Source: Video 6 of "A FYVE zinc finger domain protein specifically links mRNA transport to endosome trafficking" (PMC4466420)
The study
The authors examine Upa1, a protein with a predicted PAM2 motif (a short peptide that can bind MLLE domains, such as that of the poly(A)-binding protein Pab1), ankyrin repeats, a lipid-binding FYVE domain and a RING domain. They alter or remove parts of Upa1 and test what each contributes to its location and function in hyphae.

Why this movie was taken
It belongs to a set of mutated Upa1 versions filmed to map which part of the protein determines its location. The live hypha is from laboratory strain AB33, switched to hyphal growth by changing the nitrogen source. It expresses Upa1mP-Gfp, Upa1 with amino acid exchanges in the PAM2 motif and Gfp at its C-terminus, made at the native upa1 locus. Single panel, one fluorescence channel, contrast inverted: darker means more Gfp. 150 frames, 200 ms each, clock in seconds (0 to 29.8 s), displayed at 5 frames/s. Scale bar 10 µm.

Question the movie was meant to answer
With the PAM2 motif mutated, where in the hypha is the Upa1 signal, and does it move or stay in place over time?

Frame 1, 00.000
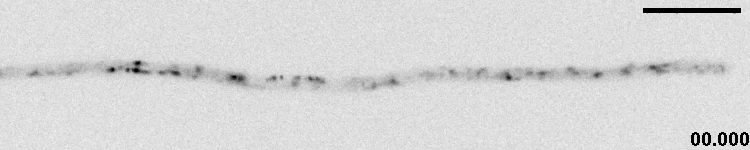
The AB33 hypha is a long, polar cell that depends on microtubule transport to connect its growing tip with the rest of its cytoplasm. Other work in *U. maydis* shows kinesin-3 and dynein carrying Rab5a-positive early endosomes in both directions along microtubules. Those endosomes also carry mRNAs bound by Rrm4, together with the poly(A)-binding protein Pab1. Upa1 has parts suited to both sides of this system: its FYVE domain could bind PI3P on the endosome membrane, while its PAM2 motif could bind the MLLE domain of Pab1. Here PAM2 is mutated, so the test is whether Upa1 needs that contact to reach its normal place, or whether other regions suffice.

At time zero, Upa1mP-Gfp is not evenly dissolved in the cytoplasm. It is concentrated in many discrete puncta along roughly 70 µm of hypha, over a weaker diffuse pool, and the close-up resolves neighbouring spots of unequal brightness, some perhaps several carriers lying together. This pattern suggests that the mutant protein still joins compact structures, probably endosomes held through FYVE. One channel without an endosome marker cannot exclude aggregates or other compartments, and a single frame cannot show motion. Sustained, directed runs would favour motor-driven carriers, whereas fixed spots would argue against them.

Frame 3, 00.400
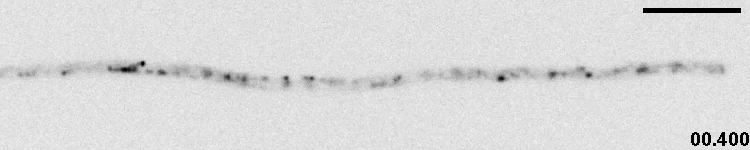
The hypha is probably hauling Upa1mP-Gfp on motor-driven carriers, because several puncta shift in steady steps over just 0.4 s. Toward the visible hyphal end, three distinct puncta each move about 0.8 to 1.3 µm away from that end, roughly 2 to 3 µm/s. Another punctum lying among them moves about 1 µm the opposite way, as does the strong peripheral spot in the dense cluster farther back, by about 0.7 µm. Opposite directions within one hypha rule out whole-cell drift and argue against bulk cytoplasmic flow.

These speeds fit the microtubule transport of early endosomes known in *U. maydis*, so the mutant protein is probably riding them, plausibly through FYVE, without needing an intact PAM2. Three time points cannot establish long runs, nor assign kinesin-3 or dynein to a direction without knowing microtubule polarity. The crowded clusters also rearrange, but their individual carriers cannot be followed reliably. This already weakens the idea of fixed aggregates for the moving puncta.

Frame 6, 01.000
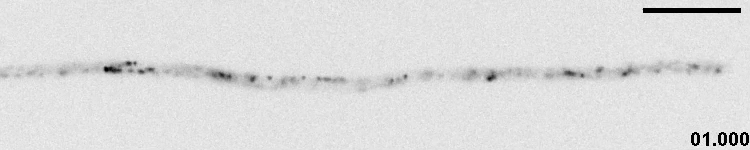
Upa1mP-Gfp carriers keep running in both directions, and some runs now last long enough to look processive, as expected for motor-driven endosomes. The strong punctum in the half nearer the visible hyphal end has gone on moving away from that end, about 1.1 µm in 0.6 s (1.8 µm/s). Farther back, the dense cluster's brightest part shifts the same way by roughly 2 µm, then spreads into several spots, so it is probably a group of carriers rather than one solid aggregate. Beside it, a punctum moving away from the end appears to pass another heading toward it, perhaps on neighbouring tracks.

The cluster's peripheral spot, which earlier moved toward the end, now moves back about 1.4 µm. That could be a reversal, for example a switch of active motor, but it could also be an exchange of identities, since two spots resolve there by 1.0 s. Another punctum advances about 0.7 µm toward the end and then pauses. Mutating PAM2 has evidently not immobilised these carriers, though without wild-type Upa1 here, subtler defects remain open.

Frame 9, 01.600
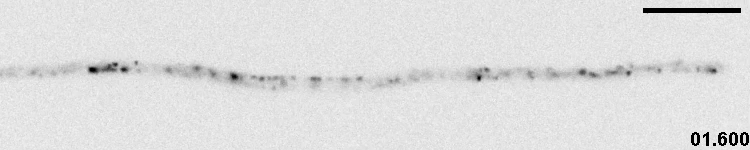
Upa1mP-Gfp carriers now make steady, opposing runs through the same short stretch of hypha, strengthening the case for motor-driven transport. The dense cluster's brightest part moves away from the visible hyphal end by about 1.5 µm in 0.6 s (2.5 µm/s), in near-equal steps. A punctum behind it follows at about 3 µm/s, while its former neighbour runs toward the end equally fast. Farther along, an elongated patch tightens and advances toward the end by about 1.4 µm, and the strong punctum nearer the end continues its backward run at about 2 µm/s.

The two peripheral spots behave independently: the larger runs back about 1.4 µm, while the smaller stays almost still. Each carrier probably has its own motor engagement, and the still one may be paused or tethered. The earlier apparent reversal remains unproven. PAM2 mutation therefore leaves Upa1 on carriers capable of sustained movement in both directions, although their endosomal identity remains inferred.

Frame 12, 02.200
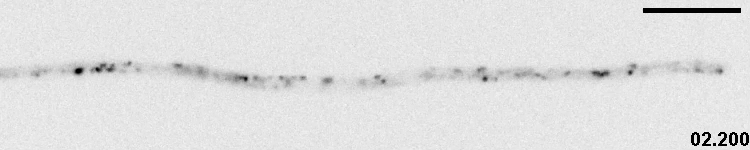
Upa1mP-Gfp carriers keep running both ways, and the dense cluster now moves largely as a convoy. Its brightest carrier continues away from the visible hyphal end by about 1.4 µm in 0.6 s (2.4 µm/s), and the larger peripheral spot follows about 3 µm behind at almost the same speed. The smaller spot, almost still before, also shifts back. They may share a motor type and track, or be linked to one moving structure; this movie cannot tell.

The strong punctum that had been running back from the end stops, then starts endward by about 0.6 µm. A second spot is resolved beside it during the turn, so this is probably one carrier switching motors and not an exchange of identities.

Elsewhere, a punctum heading endward at about 3 µm/s closes to roughly half a micrometre from one coming back. Nearer the end, several spots condense into one and spread again within 0.2 s, fitting carriers overlapping as they pass better than stable fusion. The formerly elongated patch advances about 1.1 µm endward but slows with each step. PAM2-mutant Upa1 thus remains on processive carriers.

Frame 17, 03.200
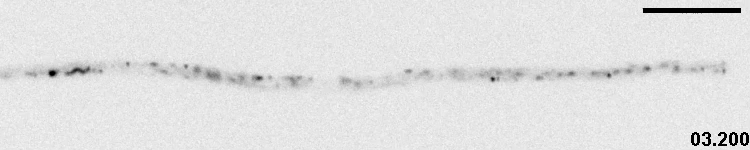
Motor-driven transport now carries the leading Upa1mP-Gfp convoy as a near-rigid unit. Its brightest carrier runs about 2.7 µm away from the visible hyphal end in 1.0 s, in almost equal steps. The group behind keeps a gap of about 1.3 µm while joining into a wavy chain. Matched speed on shared or neighbouring tracks could explain this, as could physical linkage, which the constant gap makes more plausible but does not prove.

A small peripheral spot that the convoy has left behind stays almost still throughout, so not every carrier is moving. Mid-hypha, a punctum runs endward at about 3 µm/s after a brief hold. Nearer the end, the strong punctum that turned round advances about 0.8 µm more and then stops, so it has run in both directions, as expected if one carrier can engage opposing motors in turn. The patch that had been slowing does not halt: it goes on endward at about 1.3 µm/s. PAM2-mutant Upa1 therefore stays on its carriers through runs, turns and pauses.

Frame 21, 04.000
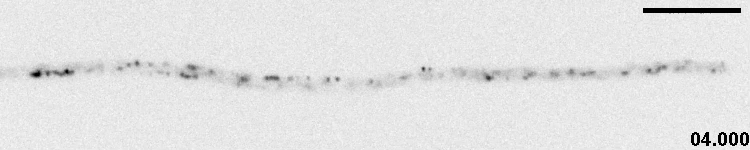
Motor-driven transport continues both ways, but the leading Upa1mP-Gfp convoy now looks like several carriers moving together rather than one rigid unit. Its brightest carrier moves about 1.7 µm farther from the visible hyphal end in 0.8 s (2.1 µm/s, even steps). The chain behind keeps pace but breaks into spots and rearranges, and its front spot closes on the leader. This weakens my earlier "near-rigid" reading, though flexible linkage remains possible. A faint spot ahead meets the leader, which then looks elongated; overlap is as likely as fusion.

Mid-hypha, a pair about 0.9 µm apart runs the same way into a stretch with little signal, so transport continues there, perhaps past a large organelle. Another carrier slows stepwise while approaching the end, stopping short of a neighbour. The strong punctum that had stopped stays nearly still, then shifts back about 0.6 µm, possibly a reversal. Closer to the end, one advances steadily at 2 µm/s. Upa1 thus remains on mobile carriers despite the PAM2 mutation.

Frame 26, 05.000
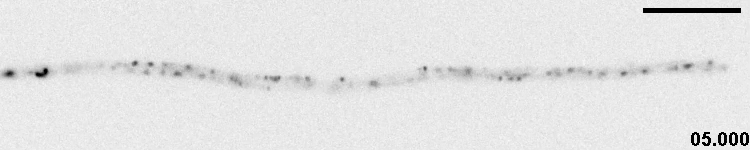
Transport by motors now pulls the former Upa1mP-Gfp convoy apart, so its members were probably not firmly linked. The leader keeps running away from the visible hyphal end, about 2.7 µm in 1.0 s in near-equal steps. The middle carrier creeps at about 0.6 µm/s until 4.6 s, so the gap between them opens to roughly 3 µm. The rear carrier, still moving at about 2.2 µm/s, catches up with the middle one. By 4.8 s they form a bent body and advance together at about 1.7 µm/s. The slow carrier may have been picked up by the faster one or restarted on its own motors; contact does not prove fusion.

Nearer the end, the suspected reversal becomes a real run: the strong punctum goes back about 2 µm by 4.8 s, at over 2 µm/s. It has now turned twice, so the same carrier probably uses opposing motors in turn.

Mid-hypha, a few spots hardly move for the whole second, consistent with paused or tethered carriers. PAM2-mutant Upa1 thus stays punctate on moving, turning and resting carriers.

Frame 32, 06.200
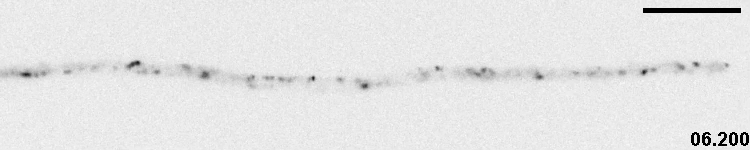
Motor-driven transport splits the convoy further, so its carriers still behave as separable units. The leader runs out of the imaged stretch by about 5.6 s, still moving away from the visible hyphal end. The bent body behind it compacts into one intense spot and slows to only about 0.2-0.4 µm/s by 6.0 s, then loosens into an elongated, dimmer group. Several carriers gathering and separating explain this better than lasting fusion.

From 5.4 s a small, faint punctum emerges beside that body and runs endward by about 2.2 µm in 0.8 s (2.7 µm/s). It may have split off, as a piece of endosome pulled away by opposing motors, or merely passed through. Mid-hypha, another carrier runs endward at about 2 µm/s and strengthens, while a punctum between these two regions stays put as signal collects around it, perhaps a shared pausing site. PAM2-mutant Upa1 remains on carriers that run, pause and separate.

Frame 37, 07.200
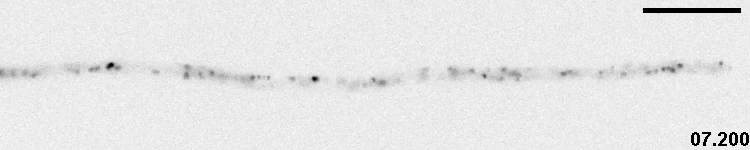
Motor-driven transport now moves the carriers that had collected mid-way between the convoy remnant and the mid-hypha, so their stop was a pause and not permanent anchoring. This Upa1mP-Gfp group runs about 2.5 µm away from the visible hyphal end in 1.0 s and draws together into a compact, intense spot. A dimmer part pulls ahead at roughly 3.5 µm/s while a small carrier trails behind at about 3 µm/s, fitting separable carriers, though stretching of one membrane remains possible. The small punctum that left the convoy remnant keeps running endward at about 2.4 µm/s, and by 7.2 s it overlaps the dimmer part. The convoy remnant itself, nearly 10 µm farther back, loosens into weak, scattered signal.

Mid-hypha, a carrier runs back about 2.5 µm and reaches a punctum that stays almost still; the two become one intense spot. This suggests a pausing site, but docking, fusion or brief overlap look alike here. Near the end, one punctum advances at about 2.5 µm/s, then slows, as another approaches from the end side at nearly 2 µm/s. PAM2-mutant Upa1 thus stays on carriers that can resume running after a pause.

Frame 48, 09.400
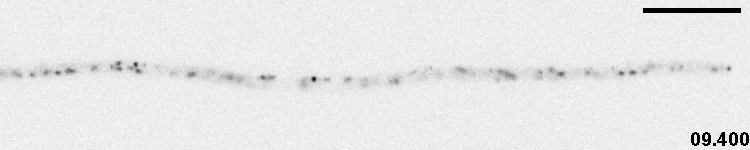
Opposing motor-driven traffic now breaks up the compact group that ran back from its pausing place, so it was a temporary gathering and not a fused endosome. Its larger part shifts about 1 µm farther from the visible hyphal end by 7.6 s, and a smaller carrier runs on ahead of it. A distinct Upa1mP-Gfp carrier then emerges and runs endward by about 2.4 µm in 1.0 s, before slowing almost to a stop by 9.0 s. It may be the endward punctum that overlapped the group at 7.2 s, or a member that reversed.

Another carrier runs the opposite way at about 2.6 µm/s from 8.0 s. The two merge into a streak at 9.0 s, then lie side by side across the hypha at 9.4 s, fitting encounters on neighbouring tracks. Mid-hypha, the intense punctum and a short row behind it stay nearly in place for the full 2.2 s, supporting long pauses or tethering. PAM2-mutant Upa1 thus marks both mobile and resting carriers.

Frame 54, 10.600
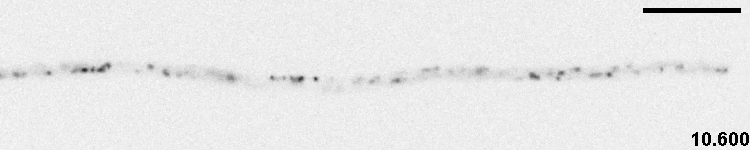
Opposing motor-driven traffic now gathers Upa1mP-Gfp carriers into a new group where the previous one dispersed. An intense carrier arrives from behind and runs endward by about 1.8 µm from 9.8 to 10.6 s (2.2 µm/s, fairly even steps). Over the same time, another on the far side runs back by about 2 µm, and signal between them condenses into a row nearly 4 µm long. Several spots remain resolved, favouring crowding on neighbouring tracks over fusion.

A strong punctum in that region stays still until 10.0 s, then leaves endward at over 2 µm/s. It was thus paused rather than permanently anchored, perhaps until a motor engaged.

Mid-hypha, the intense resting punctum resolves into at least two spots by 9.6 s, so it was probably several carriers. One part then leaves backward and moves about 1.4 µm away by 10.6 s, while the other stays exactly in place: members of one pausing group are released separately. The punctum closest to the end also stays within about half a micrometre. PAM2-mutant Upa1 still marks carriers that pause, restart and regroup.

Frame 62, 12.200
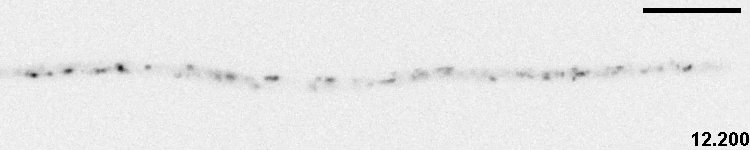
Motor-driven carriers now pass one another without interference, the clearest sign so far that opposing traffic uses separate tracks. The row noted at 10.6 s condenses into one intense Upa1mP-Gfp spot by 11.0 s, then breaks up again from 11.4 s, so it too was crowding rather than stable fusion. A faint carrier from its front runs endward at about 3 µm/s. Another runs back at nearly the same speed, covering about 3.5 µm in 1.2 s; they lie side by side at 11.6 s and both continue unslowed. The backward carrier then overlaps a second endward one at 12.2 s, making a bright spot that is probably another passing.

Mid-hypha, the pausing group comes apart in both directions. The member that left first runs on backward by about 2.5 µm, and the front one restarts endward after 11.0 s, covering about 1.4 µm, so a gap of about 5 µm opens where they had rested together. The punctum closest to the end, long nearly still, probably departs backward, quickly and then more slowly. PAM2-mutant Upa1 stays on carriers throughout.

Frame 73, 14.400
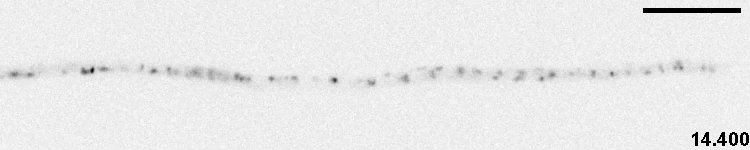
Opposing motor-driven traffic now explains a short-lived Upa1mP-Gfp peak as carriers crossing, not fusing. The strongest carrier in the rear part of the hypha barely moves until 12.6 s, then runs away from the visible hyphal end at about 2 µm/s and slows to about 0.8 µm/s after 13.6 s. A faint carrier comes endward at roughly 2-2.5 µm/s. Around 14.0 s the two make one compact, intense spot, and by 14.4 s a weaker spot lies about 1 µm beyond on the endward side, where the faint carrier should be if it had simply passed. A larger, elongated group follows endward at about 2 µm/s and reaches the slowed carrier by 14.4 s. The slowing could be crowding, or partial motor disengagement; the movie cannot separate these.

Farther endward, a dense group gathers, then spreads into a string of spots by 14.4 s, again fitting separable carriers. PAM2-mutant Upa1 still marks starting, running and slowing carriers.

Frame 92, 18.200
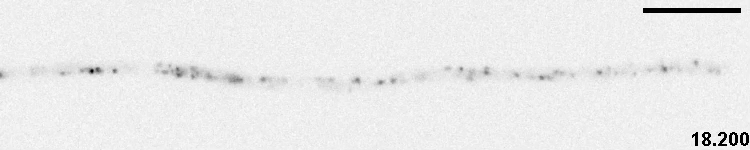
Motor-driven traffic keeps redistributing Upa1mP-Gfp carriers, enough to empty and partly refill whole stretches of the hypha. A mid-hypha segment that held several puncta at 14.4 s is nearly free of them over about 5-6 µm by 17.0 s, and signal re-enters from its endward side by 18.2 s. A similar gap of about 4 µm opens farther back. The weak signal left in the emptied segment suggests that little mutant Upa1 is free in the cytosol, though a large organelle could also exclude it.

Between the two gaps, the dense group stays populated while its members rearrange. An intense spot at 15.0 s separates by 15.6 s, again favouring crowding over fusion. Farther back, strong signal stays within about 1 µm throughout, as if the carrier that was slowing has paused, although exchange between carriers is possible. Signal also persists near the visible end without obvious build-up. PAM2-mutant Upa1 thus remains largely carrier-bound as traffic shifts.

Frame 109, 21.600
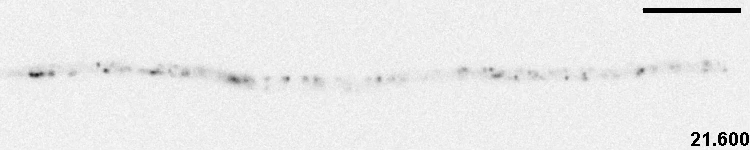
Motor-driven transport now brings a strongly labelled carrier group into view from the rear. It runs toward the visible hyphal end by about 2.6 µm from 20.0 to 21.6 s (roughly 1.6 µm/s). The Upa1mP-Gfp signal begins as a broad patch and tightens into an intense row by 21.0 s, while smaller carriers stay separate ahead and the foremost pulls away by 21.6 s. This fits several endosomes bunching and moving on their own motors better than one large fused body.

The strong carrier that had rested just behind the rear gap stays within about 0.2 µm until 20.6 s. It then sets off endward by about 1.4 µm in 1.0 s as one compact spot. Its rest of about 6 s was therefore a long pause, not permanent anchoring, and it leaves in the direction opposite to its arrival, which suggests that a different motor took over. The rear gap of about 4 µm refills by about 20.0 s, so it was a temporary lull in traffic, which makes an excluding organelle there less likely. PAM2-mutant Upa1 still marks both running and resting carriers.

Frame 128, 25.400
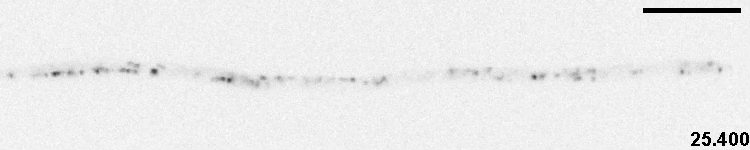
The motor-driven group from the rear now halts, separates and partly goes into reverse, so its members probably switch or balance opposing motors. Its strongest Upa1mP-Gfp carrier speeds up on its way toward the visible hyphal end, from about 1 to nearly 2 µm/s, and covers roughly 3 µm by 23.6 s. It barely moves until 24.2 s, then signal of similar strength shifts back about 1.2 µm by 25.4 s, at about 1 µm/s. This suggests a tug-of-war or a motor switch, although exchange with a carrier coming the other way is possible. The forward part separates by 23.6 s, and the group spreads into spaced spots, supporting separable endosomes.

Farther endward, another row of carriers runs toward the end by about 2.8 µm and draws together into one strong spot by 23.4 s. It then only creeps, about 1 µm by 25.4 s, as if nearing a pause. A mid-hypha stretch of about 6 µm holds almost no distinct carriers at 25.4 s, while groups on either side stay populated. PAM2-mutant Upa1 remains punctate and mobile.

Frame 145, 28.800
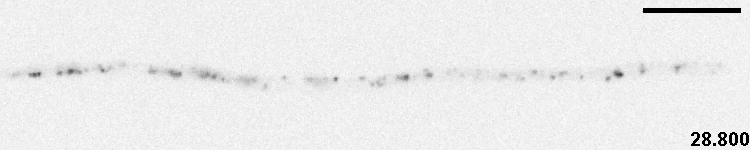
The strongest rear Upa1mP-Gfp carrier keeps running backward, so its change of direction was a real reversal and not a brief exchange of signal. It moves about 2 µm farther from the visible hyphal end by 27.8 s, slowing steadily from nearly 2 µm/s to a stop, and the same compact spot can be followed throughout. A motor switch, or a tug-of-war slowly ending in balance, would explain this.

Motor-driven traffic refills the nearly empty mid-hypha stretch by about 28.2 s, so that gap was another lull and a fixed organelle there is unlikely. Between these regions, a strong carrier creeps endward by about 2.5 µm from 25.4 to 28.2 s (0.9 µm/s), perhaps held back by opposing motors. The dense group ahead peaks at 26.0 s and spreads by 27.2 s without moving much.

A strong carrier farther endward stays within half a micrometre until 27.2 s, then weakens, perhaps as overlapping carriers separate. Nearer the end, an intense spot forms at 28.2 s and advances about 1 µm by 28.8 s. PAM2-mutant Upa1 thus stays punctate and mobile almost to the end of the movie.

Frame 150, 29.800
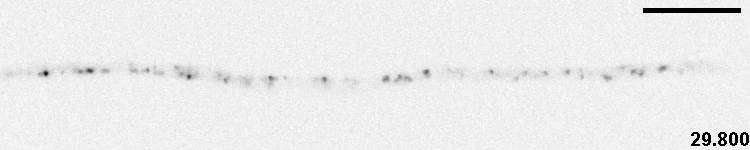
The hypha is still moving Upa1mP-Gfp carriers both ways in the last second, with no sign of transport running down. In the rear part, the strong carrier that had reversed and halted turns once more, going about 1 µm toward the visible hyphal end by 29.6 s before it stops. A small carrier runs back into it at about 1.5-2 µm/s, and the two make one intense spot. Earlier peaks of this kind dispersed, so this is probably crowding, but the movie ends before it resolves.

Mid-hypha, a row of carriers moves endward by about 2 µm and stays as separate spots. Near the end, an intense spot advances and loosens while another carrier heads back at about 1.6 µm/s, and a neighbour hardly moves.

Across 30 s, PAM2-mutant Upa1 stays largely on mobile puncta, so an intact PAM2 is dispensable for this localisation. Other regions, perhaps FYVE, probably hold it on endosomes. The movie cannot show whether Pab1 binding or mRNA transport is affected.

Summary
The hypha uses motors to keep endosome-like carriers moving both ways along its length; known work assigns this traffic to kinesin-3 and dynein on microtubules (PMC4148197). From 0 s, Upa1mP-Gfp sits on many puncta over a weak diffuse pool. Carriers run in both directions, mostly at 1.5-3 µm/s, with steady steps that rule out simple diffusion.

Up to 6.2 s a convoy runs away from the visible hyphal end and comes apart; its leader leaves the imaged stretch and the rest bunches, slows and disperses. A separate group, which had collected around a resting spot, runs back from 6.2 s and is scattered by opposing traffic by 9.4 s. Around 11.6 s two carriers pass without slowing, probably on separate tracks, while a mid-hypha pausing group comes apart in both directions. One carrier rests from 14.4 to 20.6 s, then leaves endward. Traffic opens gaps of 4-6 µm at 17-18 s and again at 25.4 s, and refills them within seconds. A group arriving from 20 s halts by 23.6 s, and its strongest carrier runs back about 3.5 µm before turning again. Traffic continues in both directions to 29.8 s.

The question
With PAM2 mutated, Upa1 is mainly on discrete puncta along the whole imaged hypha, and these move rather than stay fixed. The movie answers this clearly. Puncta are present from 0 to 29.8 s; the convoy up to 5.0 s shows sustained runs, and opposing carriers at 11.0-12.2 s show both directions together. A minority pause, such as the mid-hypha spot at 6.2-11.0 s.

An intact PAM2 is therefore not needed for punctate, mobile localisation. Companion movies of the study support this reading: one wild-type Upa1-Gfp hypha shows very similar two-way traffic, a microtubule drug leaves puncta that do not move, and Upa1 without FYVE and RING is evenly spread. Later work reports that Upa1 is held on endosomes by FYVE and binds Rrm4 through separate PAM2-like sequences (PMC9249222), so the mutant may keep its Rrm4 link. That these puncta are Rab5a endosomes is inferred, and with one hypha of each, smaller changes in number, speed or binding remain open.

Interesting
1. Carriers repeatedly gather into intense spots and then disperse (7.2-9.4 s, 10.6-11.4 s). This could be crowding on neighbouring tracks or brief membrane contact. I am fairly confident the gatherings are temporary, but less sure of the cause. Two-colour photoconversion of endosomes would show whether they exchange membrane proteins.

2. Single carriers pause and turn round. One near the end runs back, endward and back again within 5 s, and the strongest rear carrier turns at 24.2 s and again after 28.6 s. The turns are clear; whether they reflect a motor tug-of-war, microtubule ends or organelle contacts is not. A common stopping site is only probable. Filming labelled microtubules and dynein with Upa1, and mapping pauses and turns in kymographs, would test it.

3. Carriers leave stretches of several micrometres nearly empty, which then refill. Traffic may come in bursts, leaving local delivery uneven. The gaps are clear, but chance clustering could explain them. Longer recordings of many hyphae, compared with randomly spaced simulated carriers, would distinguish these; adding Rrm4 would show whether mRNA supply fluctuates too.

